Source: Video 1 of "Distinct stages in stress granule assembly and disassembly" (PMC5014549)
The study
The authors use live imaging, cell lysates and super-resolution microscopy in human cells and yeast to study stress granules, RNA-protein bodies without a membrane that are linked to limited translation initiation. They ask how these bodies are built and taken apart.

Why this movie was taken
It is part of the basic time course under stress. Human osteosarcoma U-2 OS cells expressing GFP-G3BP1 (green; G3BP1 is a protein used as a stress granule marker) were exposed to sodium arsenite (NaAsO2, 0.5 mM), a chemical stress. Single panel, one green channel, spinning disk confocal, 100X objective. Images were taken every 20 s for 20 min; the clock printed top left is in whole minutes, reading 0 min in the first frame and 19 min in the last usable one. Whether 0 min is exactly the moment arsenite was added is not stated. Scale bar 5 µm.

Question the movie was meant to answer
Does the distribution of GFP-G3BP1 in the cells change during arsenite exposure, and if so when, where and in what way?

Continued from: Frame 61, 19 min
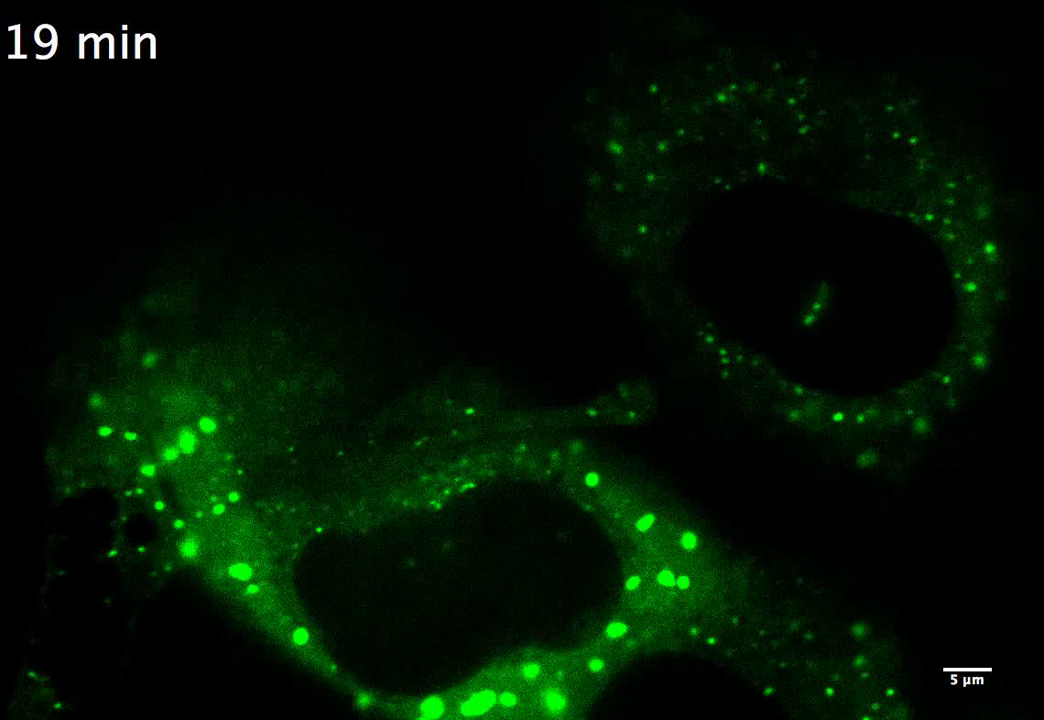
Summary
G3BP1 is an RNA-binding protein that stays largely soluble while mRNAs are being translated. From other work, oxidative stress activates HRI, which phosphorylates eIF2α and stalls initiation (PMC5344523), and mRNAs released from polysomes condense with G3BP1 (PMC10824102). This movie reports only the G3BP1 step. From 0 to about 10 min, GFP-G3BP1 filled the cytoplasm and was largely excluded from nuclei. Most flecks came and went; one in the adjoining cell was there from the start and fluctuated without steady growth, so it was probably not stress-induced. From about 7 to 10 min the upper cell drew away from the strip beside it. A single dot on the lower cell's flank appeared just before 10 min and lasted. At about 11 min scattered points joined it, and by 12 min granules were convincing in the lower and adjoining cells. The upper cell followed by 14 min. Granules then grew rapidly, and from about 15 min many small bodies in the lower cell gave way to fewer, larger ones, probably through recruitment and some merging. By 19 min the larger ones reached about 1-3 µm, while most in the upper cell stayed near or below 1 µm. The signal between granules fell by roughly 30%, more than the total, so part of the soluble pool probably moved into granules, but haze shows that much remained.

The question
Yes: GFP-G3BP1 changes from a dispersed cytoplasmic pool to discrete cytoplasmic granules. The frames at 0, 4 and 9 min show the dispersed state; those at 14 and 19 min show granules multiplying, then enlarging. Onset is at about 11-12 min in two cells and 2-3 min later in the upper one. In other U-2 OS cells at the same dose, granules began at about 6 min and grew and fused until about 20 min (PMC10824102), the same course with a shorter lag. Granules first stand out on the lower cell's flank and beside a probable cell-free gap, enlarge first in its dense cytoplasm, and later occupy most cytoplasmic regions. The movie answers when, where and in what way clearly for these cells, but partly for mechanism: fusion is only probable in one optical section, translation is not reported, no untreated control is shown, and 0 min may not be arsenite addition.

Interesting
1. Granule size depends on cytoplasmic region. At 19 min, the rim above the lower nucleus holds only fine points, mostly below 1 µm, while bodies near 2 µm occupy other flanks. Crowded organelles or thin cytoplasm may limit growth or encounters. In other cells, disrupting microtubules leaves granules small and numerous (PMC3132543). The pattern is clear, the cause a guess. Test: z-stacks with ER and mitochondrial markers, and microtubule disruption.

2. Contact has mixed outcomes. Some touching granules become one body that rounds up within 20-40 s; others separate or stay elongated for more than a minute. That could mean solid-like cores, slow surface mixing, or overlap in depth. I am moderately sure, since partners may leave the plane. Test: fast 3D imaging, with photobleaching of each partner.

3. Reporter brightness does not predict timing simply. The upper cell is dimmest and last, as a concentration threshold would predict, but the adjoining cell, only about half as bright as the lower cell's arm, condenses before it, and within the lower cell the brighter arm follows the dimmer flank. Stress signalling, mRNA release or local crowding may differ. Confidence is low with three cells, and thickness affects brightness. Test: measure G3BP1 level, eIF2α phosphorylation and onset in many single cells.

